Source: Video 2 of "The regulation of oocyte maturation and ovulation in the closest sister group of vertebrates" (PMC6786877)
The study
The authors isolate ovarian follicles from the ascidian Ciona intestinalis Type A (Ciona robusta), culture them, and test how oocyte maturation and ovulation are controlled.

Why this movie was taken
It is part of setting up the in vitro assay, to see what can be followed in one follicle away from the ovary. A single immature/pre-ovulatory (stage III) follicle was incubated in artificial seawater (methods: 20°C) for 3 hr with no drug or peptide. It was filmed with a stereomicroscope every 20 s; no stain or fluorescent marker is described, so colours are not reporters. One panel; at the start, a drawing to the right of the follicle labels the oocyte, the germinal vesicle (GV, the oocyte nucleus) at its centre, and the outer follicular cells at the periphery. No clock or scale bar is visible in the frames supplied; elsewhere the paper gives mean stage III follicle sizes of about 214-229 µm. Whether the file covers the full 3 hr is unsure.

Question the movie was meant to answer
What, if anything, changes in the oocyte, its germinal vesicle and the outer follicular cell layer of an isolated follicle in culture, and when?

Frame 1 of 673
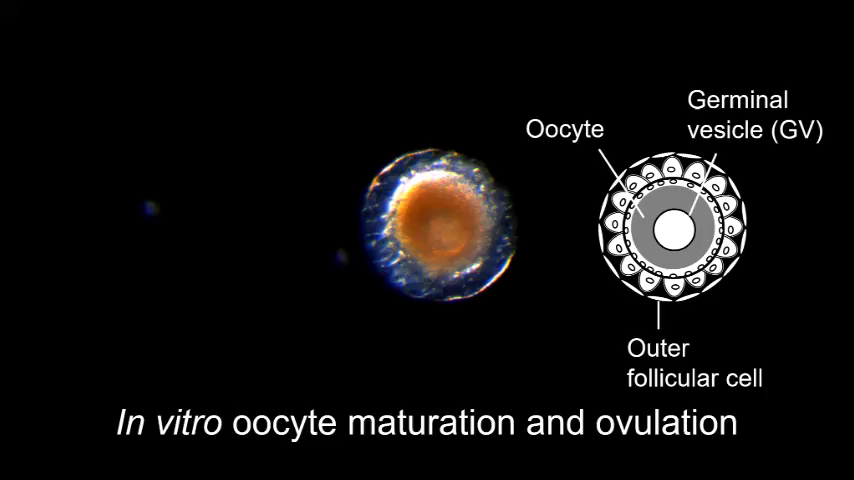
The follicle is a single oocyte inside concentric layers of somatic cells, and it is still immature and unovulated. In ascidians generally, test cells lie against the oocyte beneath the acellular vitelline coat. Inner follicular cells sit on the outside of that coat, and a thin sheet of flattened outer follicular cells encloses everything. The oocyte waits in prophase I with its chromosomes in the germinal vesicle. In other work on Ciona, MAPK signalling activates MPF (Cdk1-cyclin B), the GV breaks down and meiosis proceeds to metaphase I, where the egg awaits sperm. Ovulation is a separate step: matrix metalloproteinase activity helps open the outer follicular layer, releasing the egg with its inner follicular cells still attached.

Here a dense, yolk-filled oocyte holds a paler rounded area, probably the GV seen through the cytoplasm, as expected for prophase arrest. A broad translucent zone with radial structures, probably the inner follicular cells, separates it from a thin bright rim, the outer follicular layer. That rim shows no obvious opening, though it is faint along one side. With no hormone or peptide added, the culture asks whether an isolated follicle can complete both steps by itself, and in which order.

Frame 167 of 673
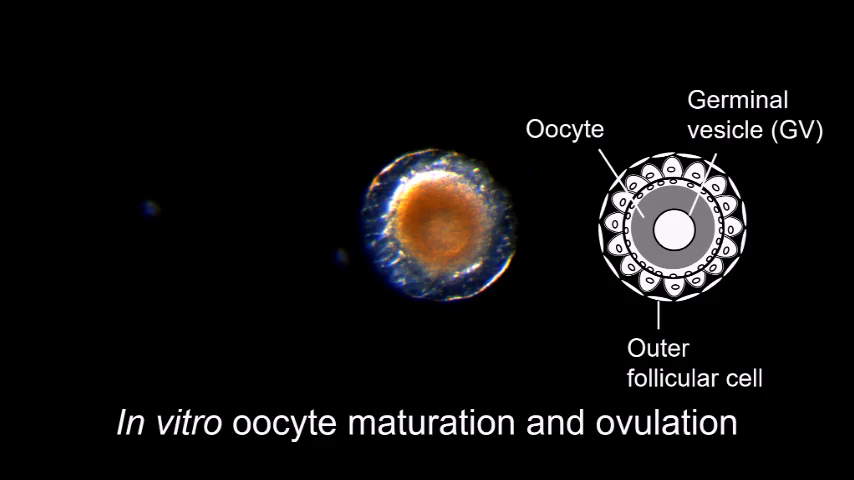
The follicle shows no visible step toward maturation or ovulation. The oocyte keeps its paler central area, so the GV is probably still intact and meiosis still arrested in prophase I. The outer follicular layer still encloses the inner follicular cells and oocyte, with no new opening or shrinkage.

This stillness is weak evidence for a biological lag. Even the small glints on the follicular cells and the loose particles nearby look the same throughout, and the labels stay up, so this stretch may be a held opening image rather than running culture time. Three hours at 20 s per frame would give about 540 frames, fewer than the 673 in the file, which fits some added still frames. I would therefore not convert these frames into minutes of arrest, or infer whether MAPK-MPF signalling or metalloproteinase activity has begun. This is best treated as the starting state: GV present, follicle closed.

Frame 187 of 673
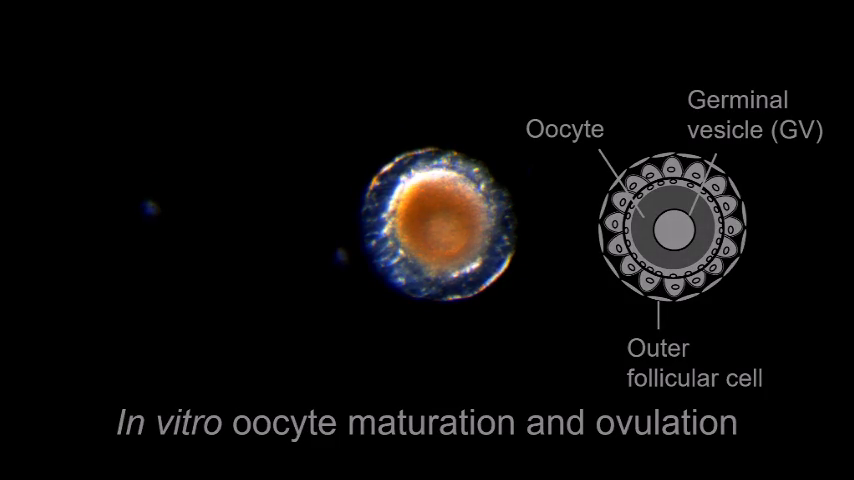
The follicle has not visibly matured or opened: the oocyte still shows the paler central area that is probably its GV, and the outer follicular layer still encloses the inner follicular cells with no new gap. The drawing and title are fading out, and the drawing's dimming GV must not be read as germinal vesicle breakdown.

Live footage is probably already dissolving in under the fading labels, because the follicle's glints begin to change as the fade starts, soon after the last frame described. If the culture sequence starts there, the roughly 500 remaining frames would span about 2.8 hr at 20 s each, close to the stated 3 hr. Time since isolation is still unknown, and this short, blended stretch says little about how long prophase I arrest lasts or whether MAPK-MPF signalling has begun. The baseline therefore remains an immature, unovulated follicle, against which loss of the pale area would suggest maturation and opening of the outer layer would mark ovulation.

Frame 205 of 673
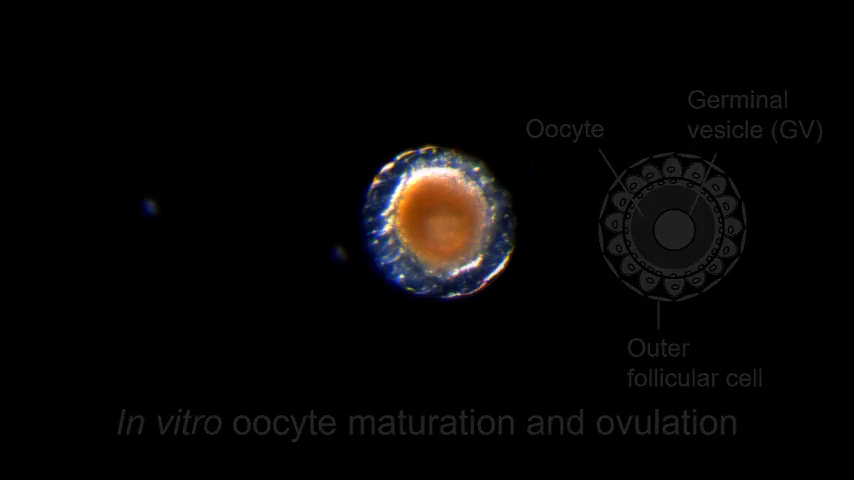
The oocyte is probably still in prophase I arrest, as the paler area taken to be its GV remains visible with about the same contrast. The outer follicular layer still encloses the inner follicular cells, with no gap, retraction or clear shrinkage, so ovulation has not visibly begun.

The glints along the rim and among the follicular cells keep rearranging, and the follicle shifts slightly together with the nearby particles, which points to drift. This fits running culture footage replacing the held opening image as the labels fade. If each frame is 20 s, this interval covers about 6 min. Any MAPK-MPF or metalloproteinase activity at this point has no visible consequence, and the glint changes alone do not show that the follicular cells are moving actively.

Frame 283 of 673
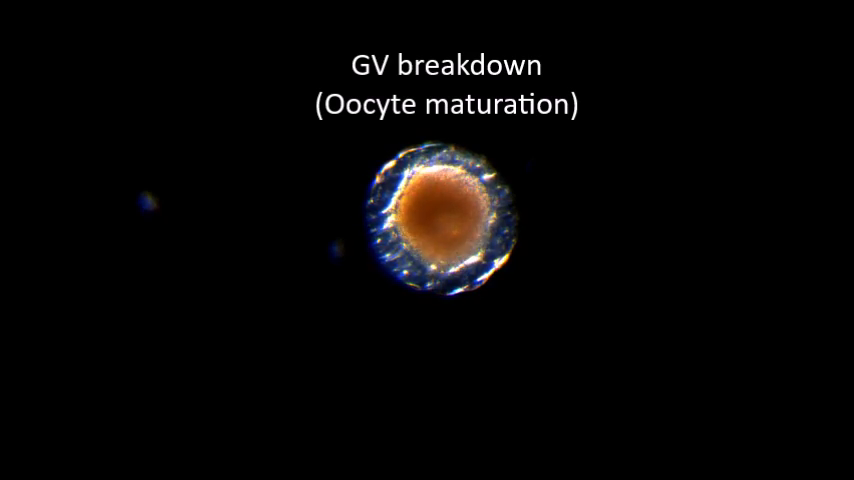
The oocyte is leaving prophase I arrest: its germinal vesicle appears to be breaking down, as the authors' caption also states. The broad pale area shrinks and fades gradually, leaving only a small faint patch in a darker, more uniform oocyte, so breakdown may not be quite complete. Drift or refocusing alone would not easily explain this steady loss, because the follicle's other features stay similarly clear.

In other work, active MPF phosphorylates lamins and nuclear pore proteins, so the envelope comes apart. Here the clear nucleoplasm is probably mixing with yolky cytoplasm, erasing the optical contrast. At 20 s per frame the interval would be about 26 min. With nothing added, the follicle probably carries its own trigger, or was already committed when isolated.

The outer follicular layer remains closed around the inner follicular cells, so maturation is visibly under way before any sign of ovulation.

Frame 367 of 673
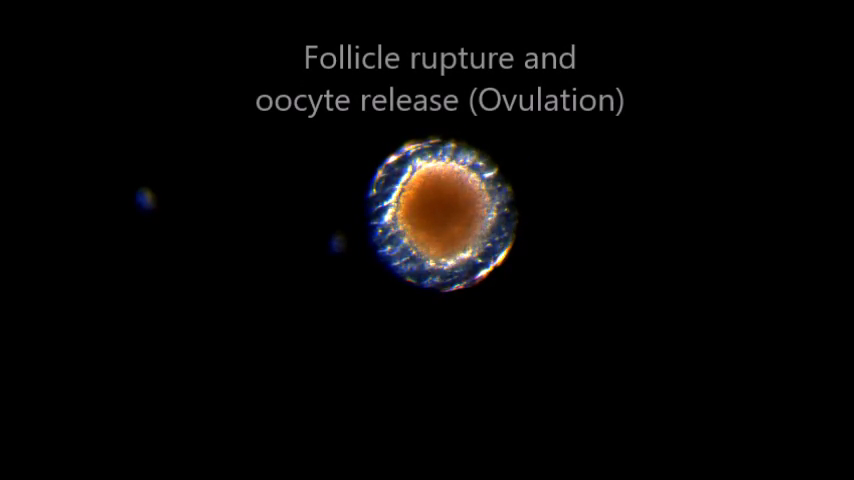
The oocyte appears to finish germinal vesicle breakdown: the faint patch left in the last note loses most of its remaining contrast over the first 11 min or so, its last trace going by about 20 min (at 20 s per frame). The yolky cytoplasm now looks uniformly dense through its centre. The nuclear contents have probably mixed with it. Meiosis is presumably moving toward metaphase I, but the chromosomes and spindle cannot be seen here.

The oocyte keeps its size and loses a little of its angular outline, with a more even granular border around it, but it does not become measurably rounder. Its long axis stays only 4-8% longer than its short one, with a hint of lengthening near the end. A slight turn of the follicle could account for this, so it is weak evidence for any change in cortical tension or in contacts with the test cells.

The follicle has not ovulated. Its outer follicular layer still encloses the inner follicular cells, and its overall diameter is essentially unchanged, although the caption now announces rupture. This interval adds about 28 min, so opening does not follow at once on breakdown. Metalloproteinases may be weakening the layer meanwhile, but nothing visible shows it.

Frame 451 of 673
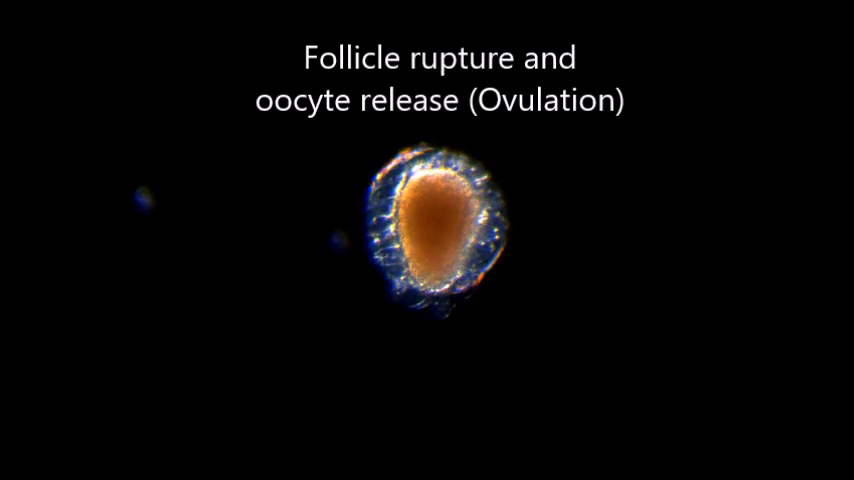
The follicle is starting to ovulate: its outer follicular layer has opened at one pole, and the egg is being driven toward the gap. The oocyte deforms first, tapering toward that pole while the rim there still looks closed. A very faint blur slowly grows just outside the pole from about 10 min into this roughly 28 min interval (at 20 s per frame); by about 16 min wispy cells are clearly beyond the rim, and the protrusion then grows. These are probably inner follicular cells leaving ahead of the egg, as expected if they stay attached to its vitelline coat.

The oocyte lengthens and narrows into a teardrop, its long axis going from about 1.1 to 1.5 times its short one, mostly after the cells begin to emerge. The follicle narrows by about 5% and the outer layer still hugs its sides. This suggests the layer is squeezing its contents through a local weak spot, probably one loosened by metalloproteinases, which in other work on Ciona are thought to digest collagen in this layer (PMC8149874). Contraction and protease activity are inferred, and the oocyte's own cortex could contribute. Tapering before visible extrusion may mean the layer yielded there before the gap could be seen. The oocyte itself remains inside.

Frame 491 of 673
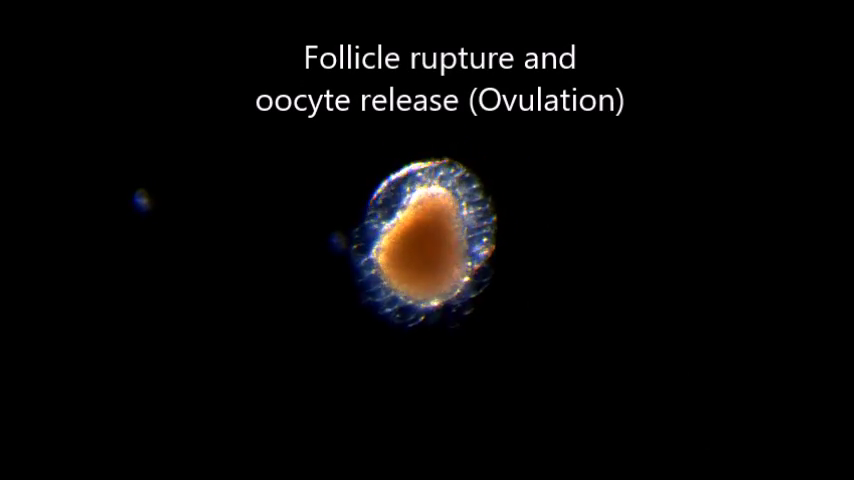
The egg is now moving out of the follicle. Its narrow leading end broadens into a barrel over the first 4 min or so (at 20 s per frame), and the egg goes on lengthening for about 4 min more, until it is nearly 1.7 times as long as wide. After a brief stall, within about 2 min, it bulges sideways at the open pole, reversing the teardrop: most of the cytoplasm now lies toward the opening, and the narrow end trails inside.

The outer follicular layer seems to be sliding back as the gap widens. It remains a bright cap over the trailing pole, while inner follicular cells fan out freely around the emerging half. The indentation on one flank probably marks the retreating edge squeezing the egg. The stall and jump suggest resistance giving way, perhaps through further tearing, though a turn of the follicle could exaggerate the change.

In *Drosophila*, follicle cells at one pole are lost and the remaining layer is squeezed back off the egg within about 13 min (PMC4608792); in mouse, smooth muscle in the outer follicle contracts before rupture (PMC11567896). A similar active squeeze would fit here, but elastic recoil alone could also do it. The egg deforms without visible leakage, so it appears intact, but it is not yet free.

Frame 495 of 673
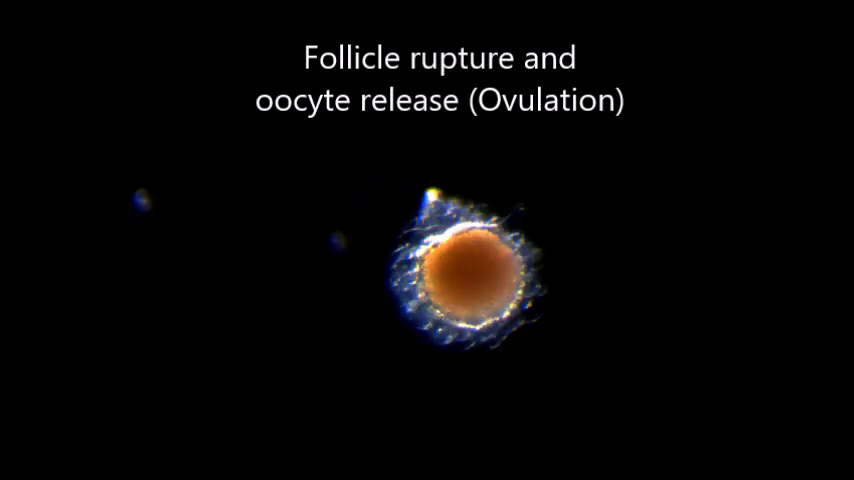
The egg leaves most of its outer follicular layer in about 80 s (at 20 s per frame), and the layer collapses behind it. Within the first 40 s the egg springs from a pear shape to nearly round and the flank indentation vanishes. In the same step it recoils by about a fifth of its diameter back toward the trailing pole, and about as far sideways, where a loosened cap still covers it. Over the next 40 s it shoots the other way, moving more than half its diameter out of the layer. By the end the cap is gone. A compact bright knot, probably the shrunken outer layer, sits atop a cone of follicular cells, so it is probably still tethered.

The nearby particles stay put through both moves, so this is not stage drift. Such rapid rounding suggests that the constricting layer imposed most of the earlier deformation, making the oocyte's own cortex a less likely cause. The brief backward jump fits stored strain being let go as the constriction slips or tears. The layer was evidently under tension; elastic recoil could explain the final snap, with contraction perhaps building that tension beforehand.

Inner follicular cells now radiate around the egg, as expected if they remain anchored to its vitelline coat.

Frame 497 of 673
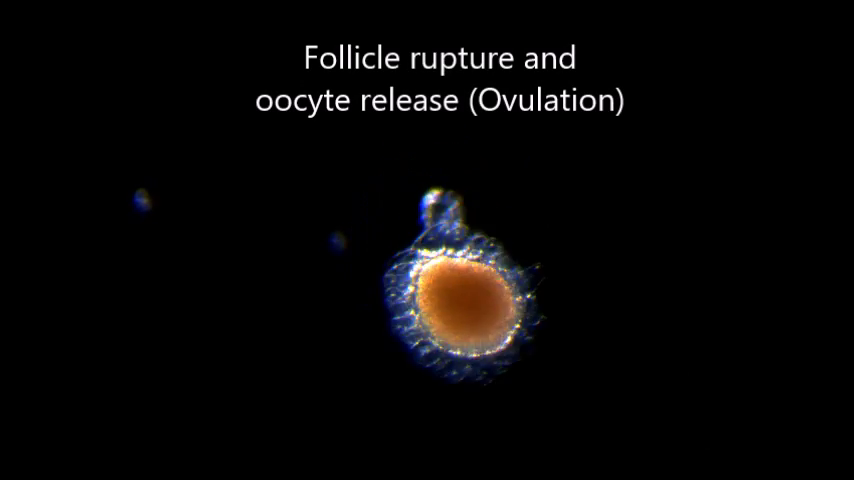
The egg pulls further out of its shed outer follicular layer, moving away by about a third of its diameter in this 40 s interval (at 20 s per frame). The bright knot stays almost in place and now looks like a small hollow pouch on a narrow neck, less than half the egg's width. This strengthens its identification as the emptied outer layer. Such a small remnant suggests a sheet that had been stretched around the follicle, though recoil and actomyosin contraction cannot be told apart here.

Thin strands still join the pouch to the follicular cells, so separation is incomplete. The egg is also more oval, nearly a fifth longer than wide, and flatter toward the neck, perhaps from residual traction or a turn.

Inner follicular cells splay around the egg, and some near the neck probably still adhere to the pouch. The cytoplasm stays dense and intact.

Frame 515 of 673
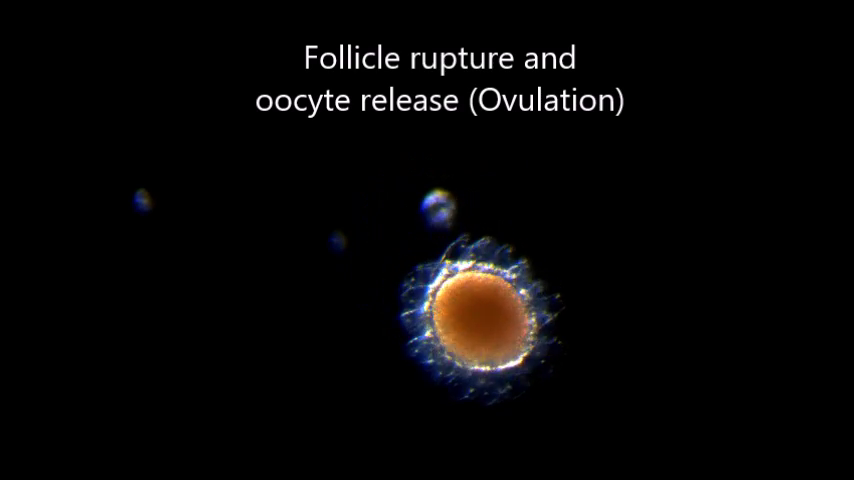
The follicle finishes ovulation: the egg separates from its outer follicular layer, over about 6 min at 20 s per frame. The pouch's neck shortens early on, and its last visible link to the cells around the egg thins until a clear gap opens about 4-5 min in. The emptied layer meanwhile rounds into a compact ball and its hollow partly closes. Rounding that continues after its load has gone could reflect contractile follicle cells, but slow viscoelastic recoil would look similar.

The egg gradually loses its flat side toward the neck and becomes rounder, from nearly a fifth longer than wide to about a tenth, which fits residual traction being released. It keeps creeping away after the gap opens, so the pouch is no longer visibly pushing it; recoiling inner follicular cells or gentle drift could do this.

Those inner cells, drawn together near the neck before, now separate into individual projections all round the egg. They probably remain anchored to an intact vitelline coat, as in ascidian eggs generally.

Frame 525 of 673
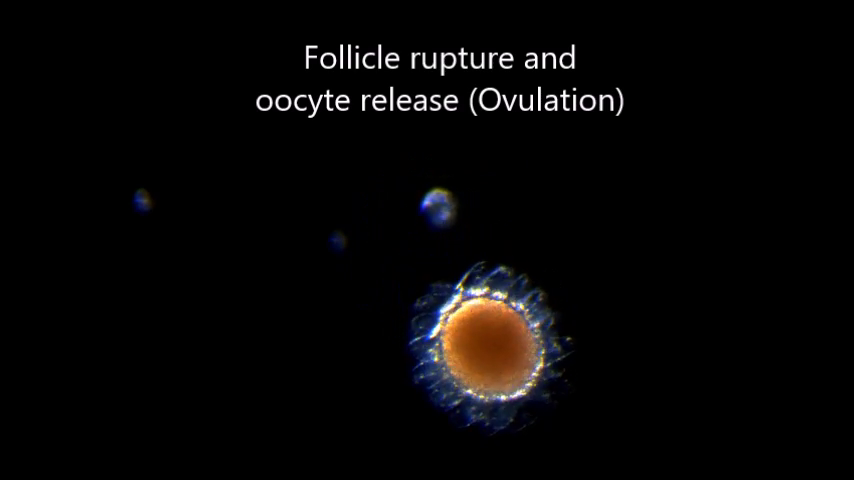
The ovulated egg keeps moving away from its shed outer follicular layer, adding about a third of an oocyte diameter to the gap over roughly 3 min (at 20 s per frame). The movement does not die away and is fastest near the end, whereas leftover recoil should slow with time. Gentle drift or sliding on the dish is therefore now the better explanation, even though the nearby particles, perhaps stuck to the dish, stay put.

The inner follicular cells travel with the egg as one unit. Their projections keep nearly the same arrangement, including the long one facing the pouch, which supports anchorage to the vitelline coat. The empty outer layer hardly changes in size, so its visible collapse is probably nearly complete.

The oocyte stays nearly round and its cytoplasm uniformly dense, with no leakage. It is presumably at or approaching metaphase I, but nothing visible here reports its meiotic stage.

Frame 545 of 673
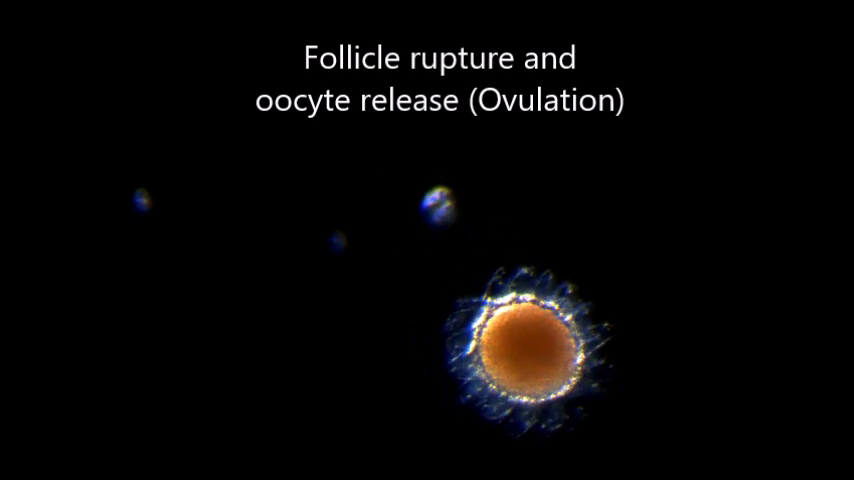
The ovulated egg and its inner follicular cells now behave as a passive free unit, with no further step of maturation or ovulation visible. The egg sits almost still for about 5.5 min, then shifts by about a third of its own diameter within the last minute (at 20 s per frame). It moves mostly sideways relative to the shed outer layer, which stays put along with the loose particles. Stored recoil should decay and push the egg away from the pouch, so this late sideways jump strengthens the case for a water current or slip on the dish.

The follicular projections make the same jump together, again supporting their anchorage to the vitelline coat. A granular band between the oocyte and its bright border is slightly clearer on one side afterward, probably from a small turn. The emptied outer layer keeps its size. The oocyte remains round and dense, consistent with an intact egg waiting at or near metaphase I, although its meiotic stage cannot be seen.

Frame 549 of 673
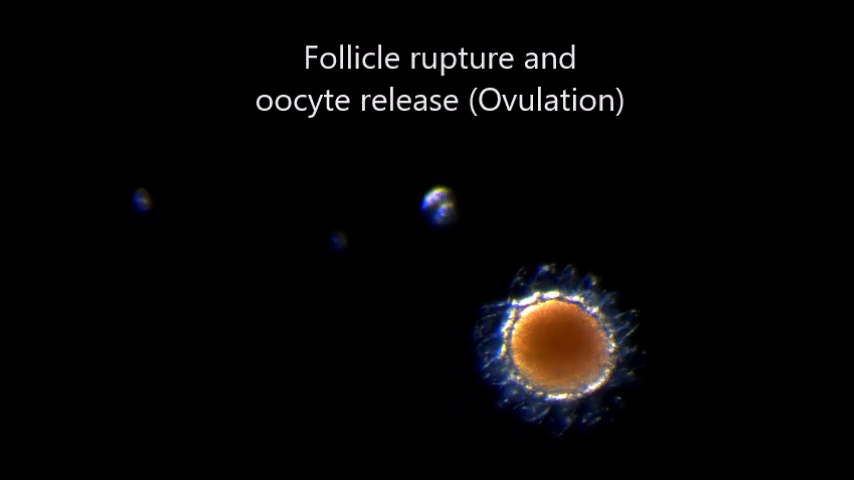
The ovulated egg is being carried along passively, with no new step in maturation or ovulation. It travels about another third of its diameter within roughly a minute (at 20 s per frame), again mostly sideways to the emptied outer layer, which stays put and keeps its size. The inner follicular cells hold nearly the same pattern of projections throughout, so the egg slides or is swept along. Rolling that far should have turned different cells to its edge, and active crawling should change their shapes.

The move extends the jump in the last note, which fits a gentle current acting on an egg no longer held by the outer layer. The spread follicular cells probably add drag; in some other ascidians they help eggs float, but this movie does not test that.

The oocyte stays round and uniformly dense, so it shows no sign of damage from its passage. Its meiotic stage remains unseen.

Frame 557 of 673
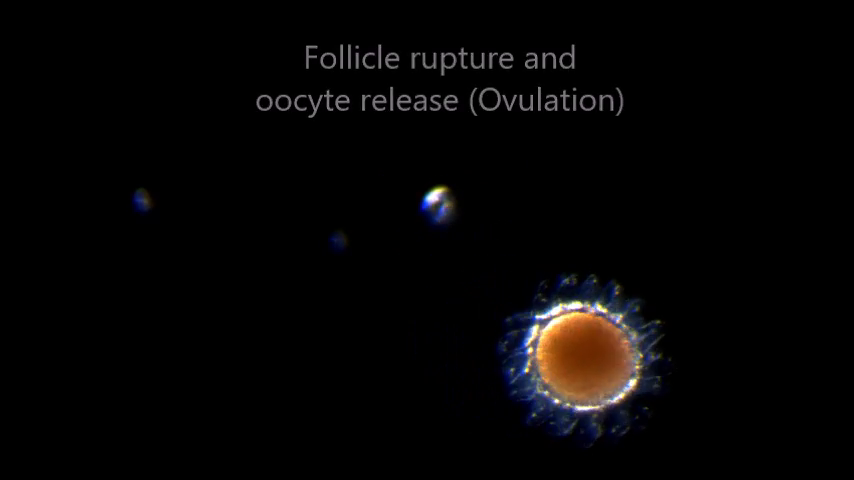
The ovulated egg stays a passive, intact unit, with no new step of maturation or ovulation. It barely moves for the first minute, then slides a bit over a quarter of its diameter in the rest of this roughly 2.7 min interval (at 20 s per frame). This time it heads mostly away from the shed outer layer rather than sideways. A stop-start path that changes direction, with a clear gap behind it, fits weak currents or slipping on the dish better than leftover recoil.

The inner follicular cells keep nearly the same pattern of projections. The granular band under the bright border narrows on the side away from the pouch, probably because the egg tilts slightly.

The emptied outer layer keeps its size and place, but its bright patches rearrange into a more ring-like outline. Its cells may still be settling or contracting weakly, though a small turn would look the same.

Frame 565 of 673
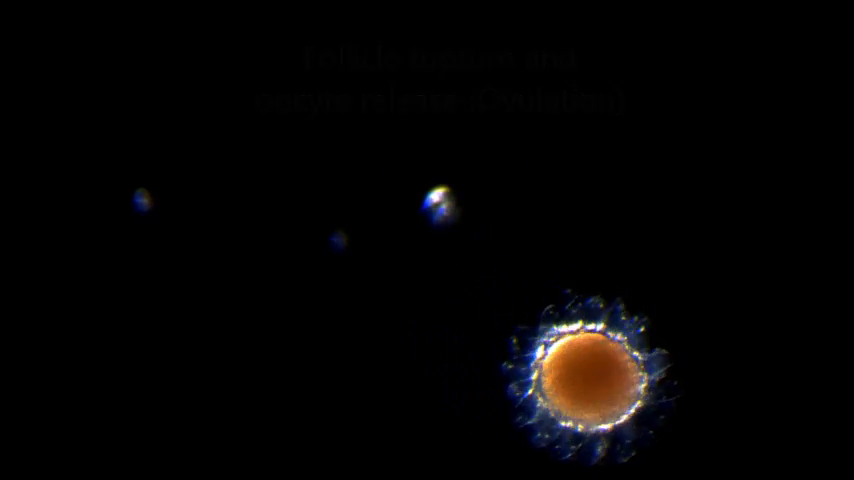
The ovulated egg keeps sliding passively, with no new step of maturation or ovulation. It moves a little under a quarter of its diameter in about 2.7 min (at 20 s per frame), again further from the shed outer layer, slowly at first and somewhat faster later. Movement that speeds up this long after separation again argues for current or slipping over stored recoil.

The inner follicular cells travel with the egg, but their projections and the beaded border beneath them change outline slightly, while the egg keeps the same slightly oval shape. A small tilt or roll as it slides would explain these changes together, so they need not mean active cell movement or cortical contraction. The cytoplasm stays dense and contained.

The emptied outer layer keeps its size and place, but its ring-like outline has partly filled in again, so that outline is better read as a slight turn than as its cells settling or contracting.

